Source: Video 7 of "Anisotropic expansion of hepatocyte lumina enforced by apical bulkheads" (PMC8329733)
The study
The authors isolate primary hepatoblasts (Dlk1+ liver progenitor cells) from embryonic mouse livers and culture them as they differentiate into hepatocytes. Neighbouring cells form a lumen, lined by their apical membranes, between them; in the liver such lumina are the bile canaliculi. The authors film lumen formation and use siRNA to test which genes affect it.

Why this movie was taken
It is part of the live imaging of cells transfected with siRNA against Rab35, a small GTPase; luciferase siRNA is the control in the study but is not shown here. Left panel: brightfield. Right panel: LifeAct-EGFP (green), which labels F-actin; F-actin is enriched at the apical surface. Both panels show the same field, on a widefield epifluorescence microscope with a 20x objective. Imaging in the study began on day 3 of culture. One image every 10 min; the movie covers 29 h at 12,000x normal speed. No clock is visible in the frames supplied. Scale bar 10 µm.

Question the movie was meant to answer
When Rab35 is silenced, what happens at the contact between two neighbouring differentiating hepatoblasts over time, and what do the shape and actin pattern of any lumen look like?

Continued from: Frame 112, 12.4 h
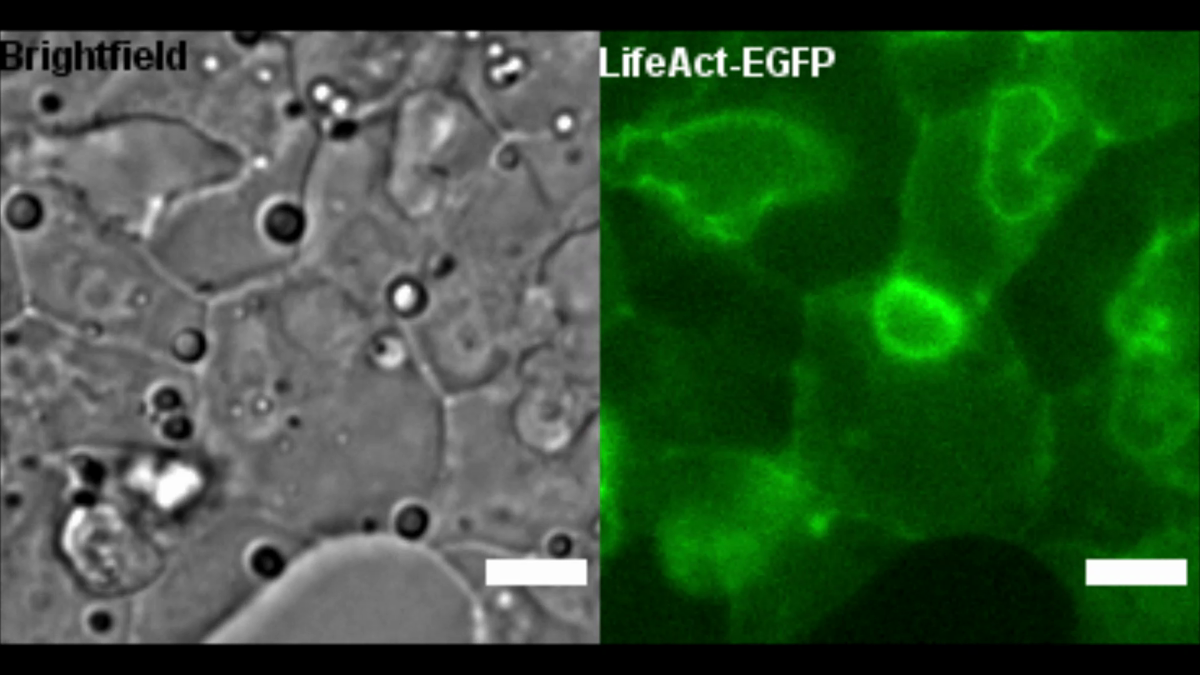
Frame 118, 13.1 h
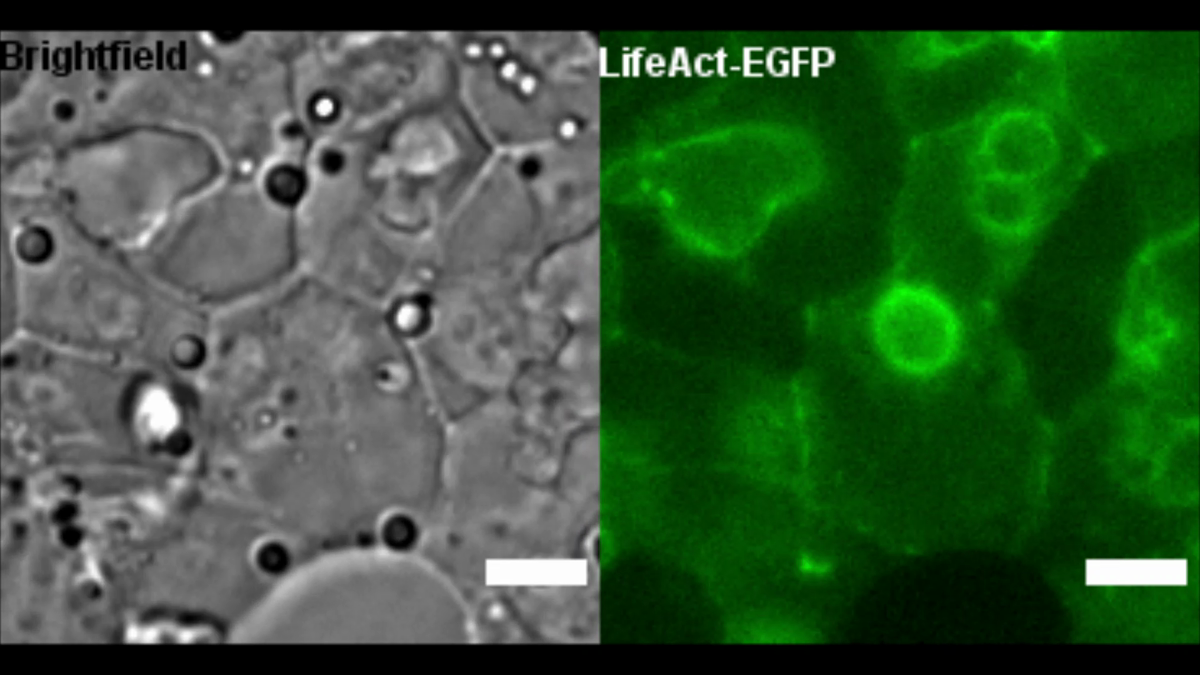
The oval cell and the large cell are probably filling their lumen further while an even actin cortex rounds it. The slightly angular ring of 12.4 h becomes almost a true circle by 13.1 h and its rim is more uniform. The distance between walls rises from about 6.9 to 7.5 µm, and the outer edge to between 9 and 10 µm. A sphere-like form that grows slowly suggests that wall tension is evening out around a fluid-filled space. The brightfield outline is no clearer, so the cavity still rests mainly on the LifeAct ring.

The far-corner structure narrows progressively at its notch, becoming a figure-eight by 12.7 h and two adjoining actin-walled rings by 13.1 h. This is probably a small lumen or vacuole being pinched in two inside the oval cell; one plane cannot show whether the halves have separated. The upper-left space meanwhile loses its spindle tip and rounds again.

At lower left, the granular part becomes highly refractile by 12.6 h, then the two bodies move apart, leaving strands. This fits loosening, dying cell remains, but motile cells on the sheet are possible.

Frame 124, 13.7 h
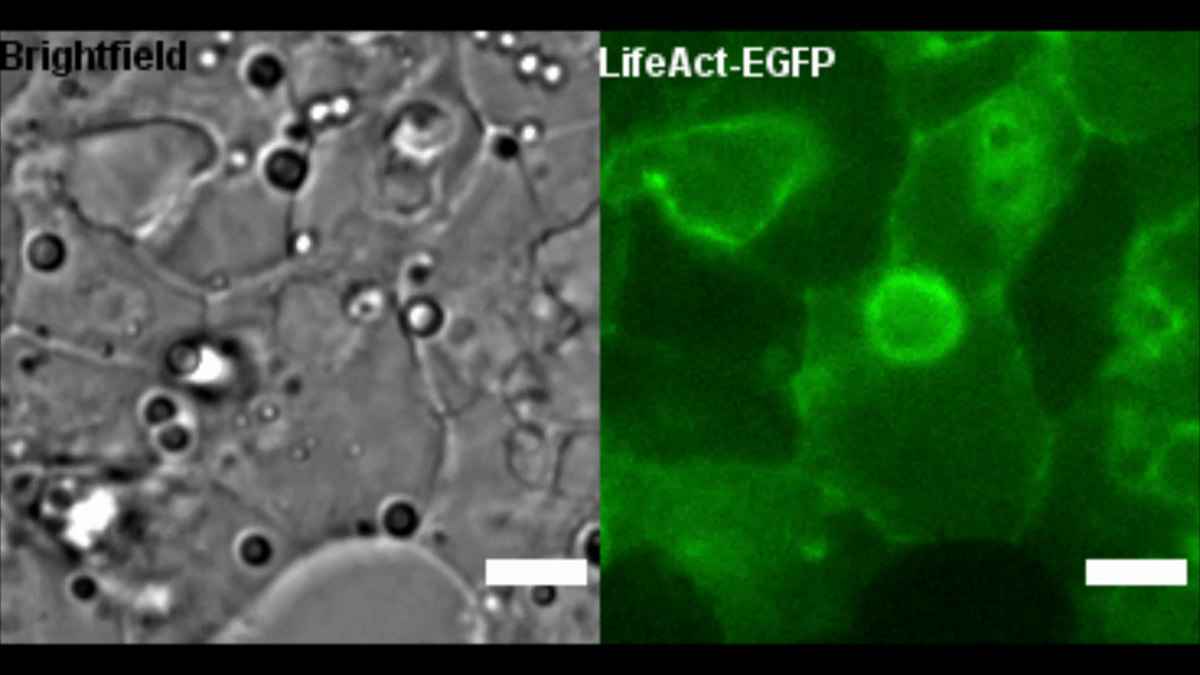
The oval cell and the large cell are probably filling their lumen a little further while keeping it round. The actin ring widens from about 9 to 9.5-10 µm between 13.1 and 13.7 h, staying closed and nearly circular. Brightfield again shows a faint rounded outline there by 13.6 to 13.7 h, which supports a fluid-filled cavity. The gain is small, and the softer rim could partly reflect focus, so this is at most slow net filling against cortical tension.

The far-corner structure changes fastest: its two rings hold until 13.3 h, then the upper shrinks from about 7 to 3-4 µm and the lower blurs, as diffuse LifeAct signal spreads around both. Emptying lumina or vacuoles, or contraction of an overlapping cell, could each do this.

At lower left, refractile bodies jump several micrometres between frames and change shape, as loosely attached remains would, though active migration is not excluded.

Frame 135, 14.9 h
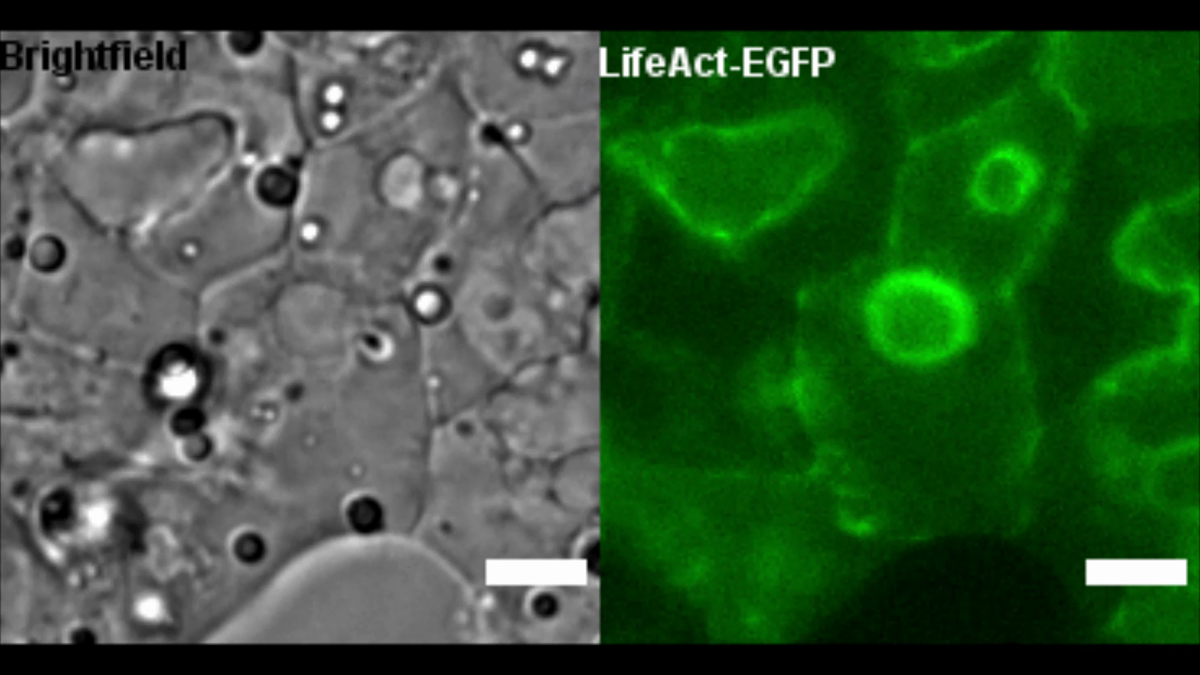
The oval cell and the large cell now have a much better-supported shared lumen: a smooth, round cavity outline becomes clear in brightfield by about 14.7 h, inside the LifeAct ring. The ring widens from about 10 to nearly 11 µm but hardly lengthens, while its centre darkens against a strong, unbroken rim. Slow net filling against a contractile cortex would explain this, with focus accounting for some of the sharpening. The lumen shows no sign of elongating into a canaliculus, but the missing control still limits attribution to Rab35.

In the oval cell's far corner, the paired rings dissolve into diffuse actin by 14.2 h, then a single, thick-walled ring about 6 µm across emerges by 14.5 to 14.9 h. It matches a smooth, pale brightfield body, which favours a remodelled vacuole or small lumen over an overlapping cell.

At lower left, thin folds appear and shift between the persisting refractile bodies, so membrane ruffling by living cells is a stronger possibility than before.

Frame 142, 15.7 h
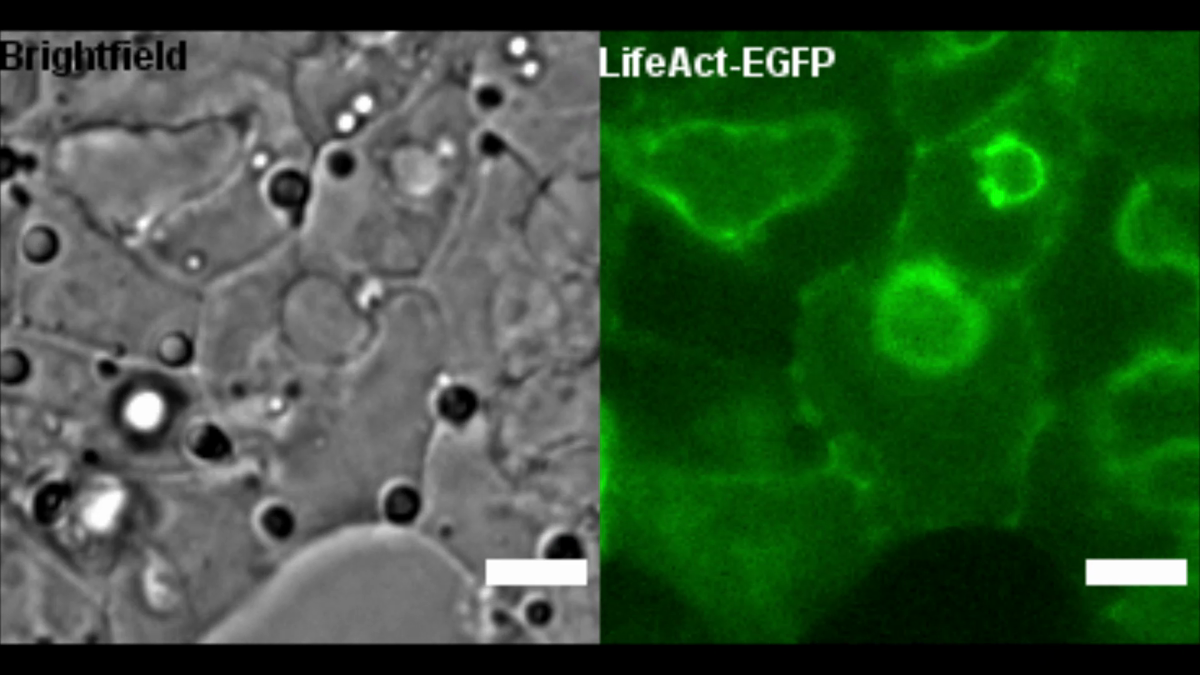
The oval cell and the large cell enlarge their lumen briefly, along the axis it had barely grown in before, and then hold it. The distance between its actin walls along that axis rises by about 1 µm at 15.0 h, making the space nearly circular, and then stays near 8.7 µm across through 15.7 h; the outer actin edge is 11 to 12 µm across. In brightfield the cavity gains a closed, nearly circular outline by 15.4 h that persists at 15.7 h and measures the same 8.7 µm. Two independent contrasts now support a fluid-filled space. Filling against roughly even cortical tension would keep it round, although so quick a step could partly be focus; the softer rim and brighter centre at 15.7 h may reflect actin above or below the focal plane rather than weaker cortex.

A refractile vesicle moves several micrometres to the lumen's edge by 15.4 h, with no visible fusion. A smooth, curved margin also appears beside the lumen, perhaps a shifting cell border or an overlapping thin cell.

The far-corner ring stays about 6 µm across but gains small, dense actin lobes on one side by 15.7 h, so its wall is being remodelled again.

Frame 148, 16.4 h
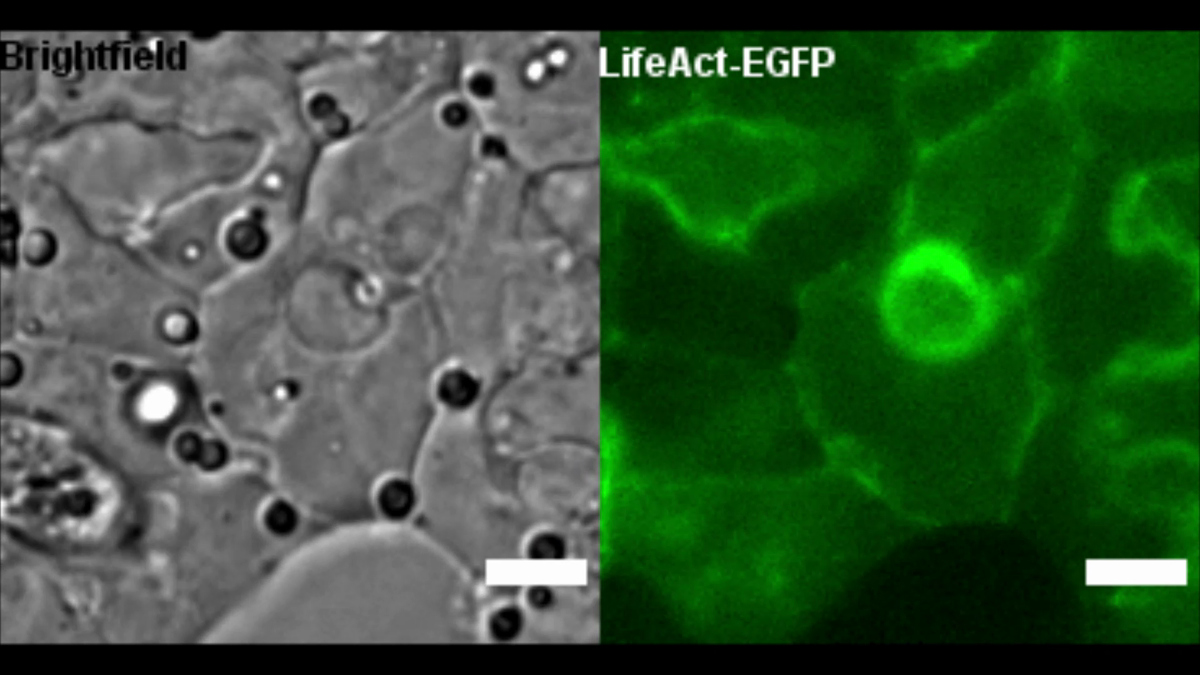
The oval cell sheds the actin coat from its far-corner ring, sends the naked body to the lumen and thickens the lumen's actin wall there, all within about 20 minutes. The ring vanishes by 15.9 h, leaving a brief diffuse patch around a still refractile, round body. At 16.0 h a similar body, about 4 µm across, lies roughly 7 µm away against the wall facing the oval cell; it shrinks to about 2 µm by 16.4 h. This favours a vacuole, perhaps a pinched-off lumen fragment, that loses its coat and moves. From 16.0 h an actin crescent strengthens on the same wall, and the lumen, steady at 8.7 µm between walls for the previous 50 minutes, widens to about 9.2 µm by 16.4 h. Fusion of the vacuole with the lumen would explain its shrinkage, the extra volume and the new actin together, but no opening between them is seen, and the body could instead leave the focal plane.

The crescent persists to 16.4 h; an obliquely viewed wall could add to it. The lumen stays nearly circular and shifts slightly toward the oval cell.

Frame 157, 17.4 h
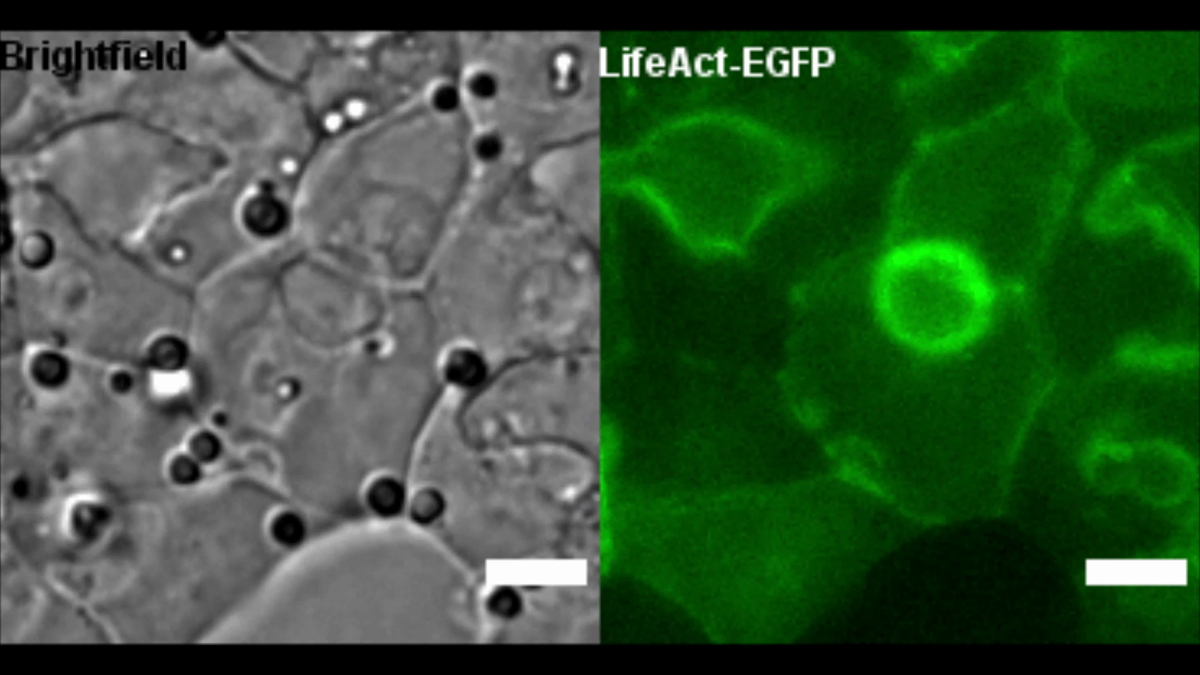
The oval cell and the large cell keep filling their lumen slowly while beginning to even out the actin around it. The distance between its walls rises from about 9.2 to 9.6 µm by 17.4 h, with the outer actin edge at about 12 µm, and the space stays round without elongating. The crescent facing the oval cell stays strong to 17.2 h, then by 17.4 h the rest of the rim has brightened slightly and the contrast is less. Cortical actin is probably redistributing or turning over as the wall spreads; a change in viewing angle could also even the rim.

The refractile vesicle slides along the lumen's edge without visible fusion. The body that reached the lumen from the oval cell's far corner is no longer distinct. The oval cell's nucleus is probably the mottled, round body beside the lumen, while the smooth pale zone beyond it is likely organelle-poor cytoplasm.

On the large cell's lower-left border, an actin patch opens into a small loop about 4 to 5 µm across, matching a brightfield outline: a second small lumen, or a membrane fold.

The granular body breaks up and mostly clears, exposing intact sheet, which favours loose cell remains.

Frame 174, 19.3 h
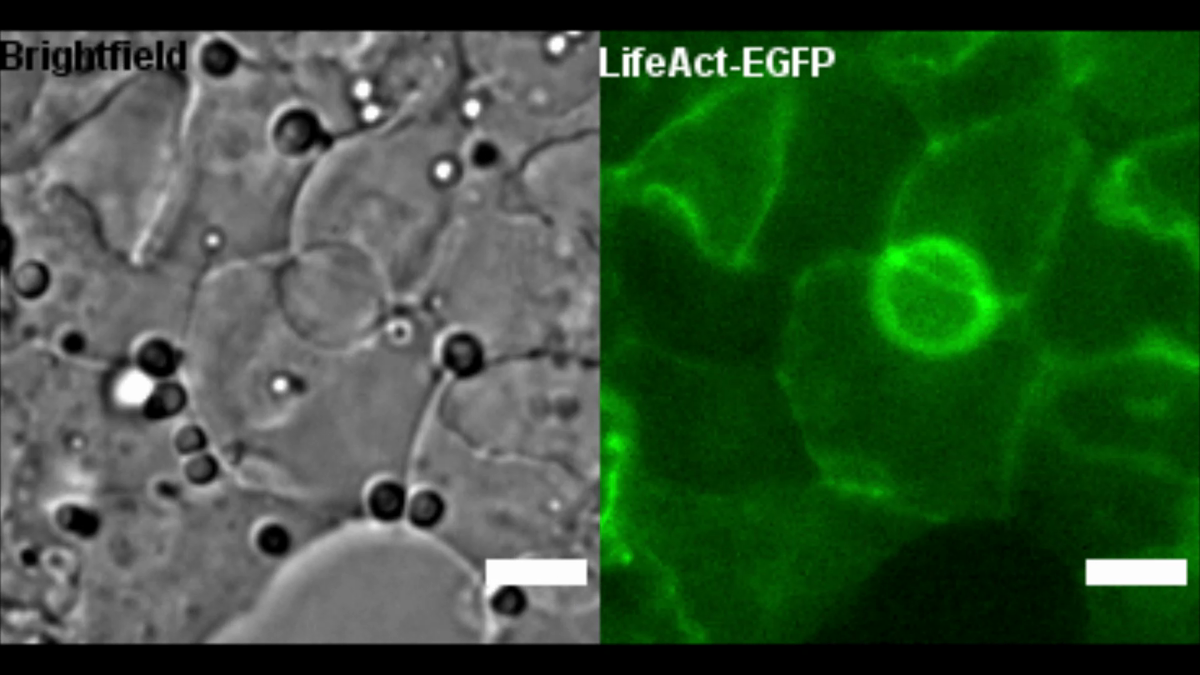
The oval cell and the large cell keep inflating their lumen while remodelling the actin around it. The distance between walls rises from about 9.6 to 10.4 µm between 17.4 and 19.3 h, close to 0.4 µm per hour, and the brightfield cavity is about 10 µm across at 19.3 h, nearly circular and without elongation. Fluid entry therefore still exceeds leakage, against a cortex tense enough to keep the space round. LifeAct thickens again on the side facing the oval cell from about 17.7 h. By 19.3 h this band resolves into an outer rim and a thin actin line crossing the lumen's upper part, roughly between its two junctional corners. The line is probably the cells' contact passing above or below the cavity; a membrane fold or a real septum is possible.

The small loop on the large cell's lower-left border flattens into a lens with a compact actin streak, which weakens my second-lumen reading and favours a fold, unless it is a collapsing lumen.

The upper-left space withdraws its side tip and stretches into a tall, straight-edged form with sharp corners. Its interior stays smooth with no visible nucleus, so a lumen pulled at its junctions remains likelier than an overlapping cell.

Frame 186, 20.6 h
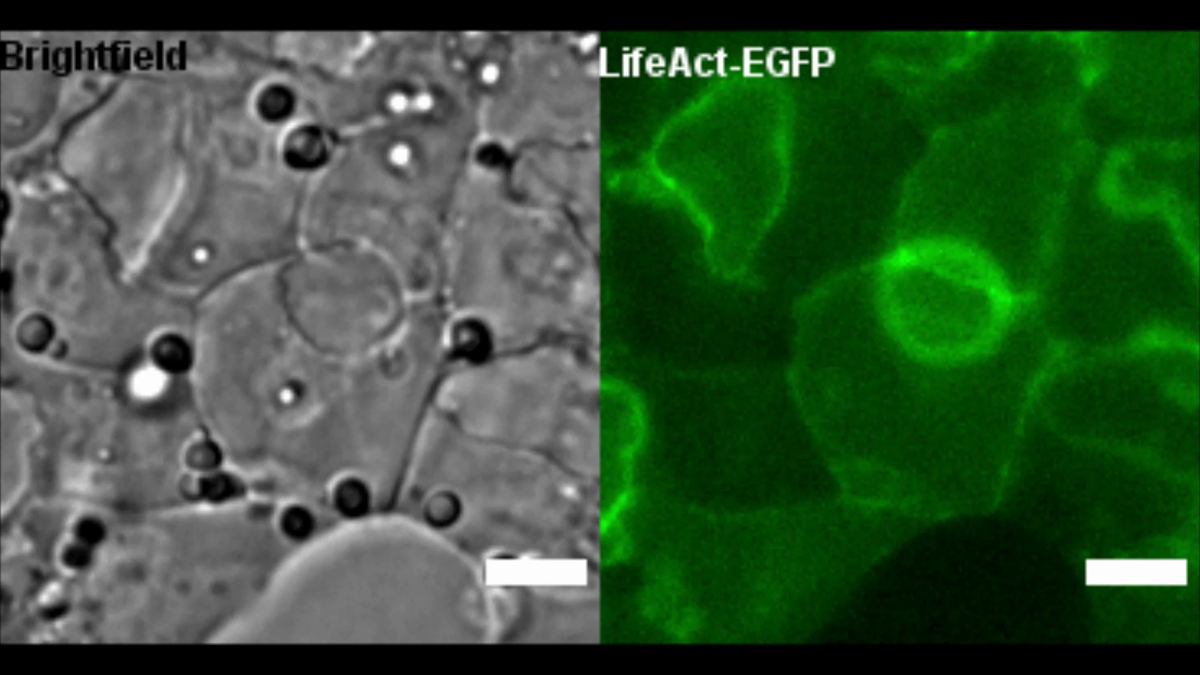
The oval cell and the large cell are still filling their lumen, by about 0.6 µm over this interval, to roughly 11 µm across the brightfield cavity. It stays round and does not elongate, as expected if fluid entry exceeds leakage while cortical tension keeps the shape. The LifeAct ring and the brightfield outline grow together, so focus alone is unlikely to explain the gain.

The actin line crossing the upper lumen persists for more than an hour and ends near the two junctional corners, while the lumen grows past it undivided in brightfield. This supports the cells' junctional contact passing above or below the cavity over a true septum; in other cultured hepatocytes F-actin is richer along the tight junction than in the rest of the apical cortex (PMC9930133). The oval cell's cap beyond the line stays actin-rich, so the two partners may build unequal apical cortices, or unequal LifeAct expression may exaggerate the difference.

The refractile vesicle skirts the lumen and fades, without visible fusion. The large cell's lower-left streak loosens into a dim loop, fitting a remodelling fold. The upper-left space rounds its side and narrows its tail, as a lumen that is filling could.

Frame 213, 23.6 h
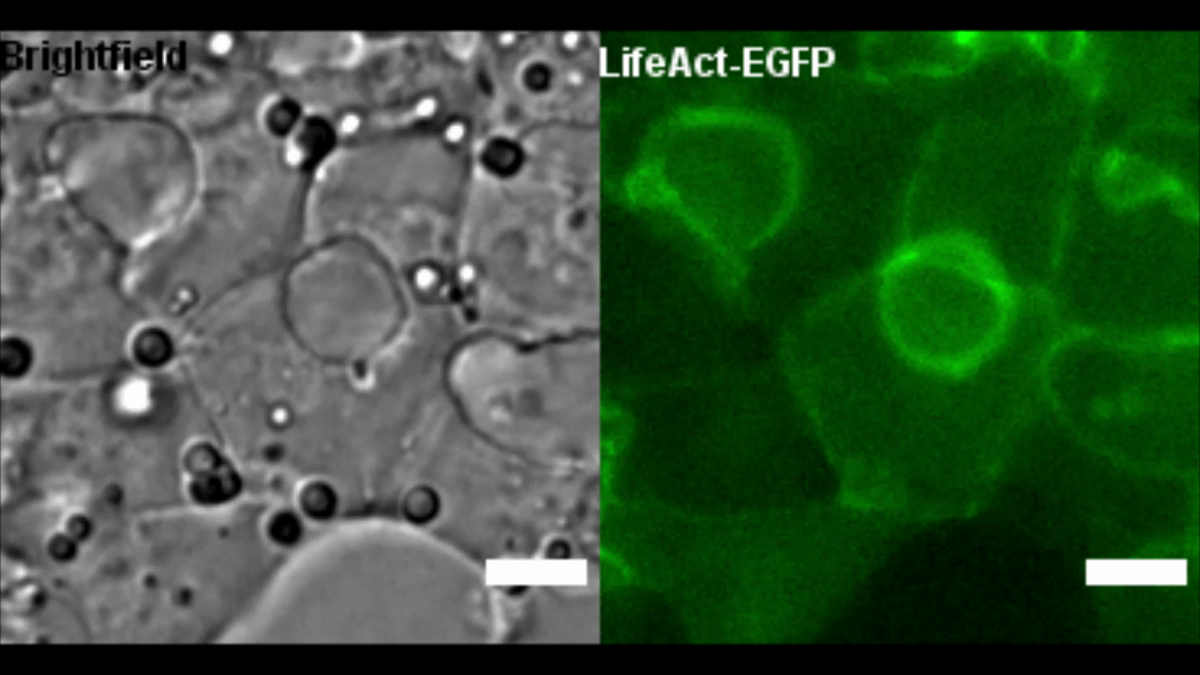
The oval cell and the large cell are still filling their lumen steadily and keeping it round. The brightfield cavity grows from about 11 to 12 µm across, mostly toward and away from the oval cell, and its thin outline becomes smooth and closed. The actin line across it bows toward the oval cell, so the line and the large cell's wall now form almost a complete ring, with a dimmer actin cap beyond. The brightfield cavity extends under that cap without a partition, which still favours a contact or obliquely viewed wall over a septum. Fluid pressure probably pushes this junction toward the oval cell as the cortex evens out tension. No elongation or branching is visible.

The vesicle repeatedly reaches the lumen's edge without visible fusion.

To the right, the refractile space that collapsed hours earlier is open again: its angular end becomes smoothly convex from about 22.2 h, and two dark granules drift and turn inside it between frames, as they would in fluid. It is probably a lumen regaining pressure. The upper-left space rounds into a dome but keeps its tail, which also fits a filling lumen.

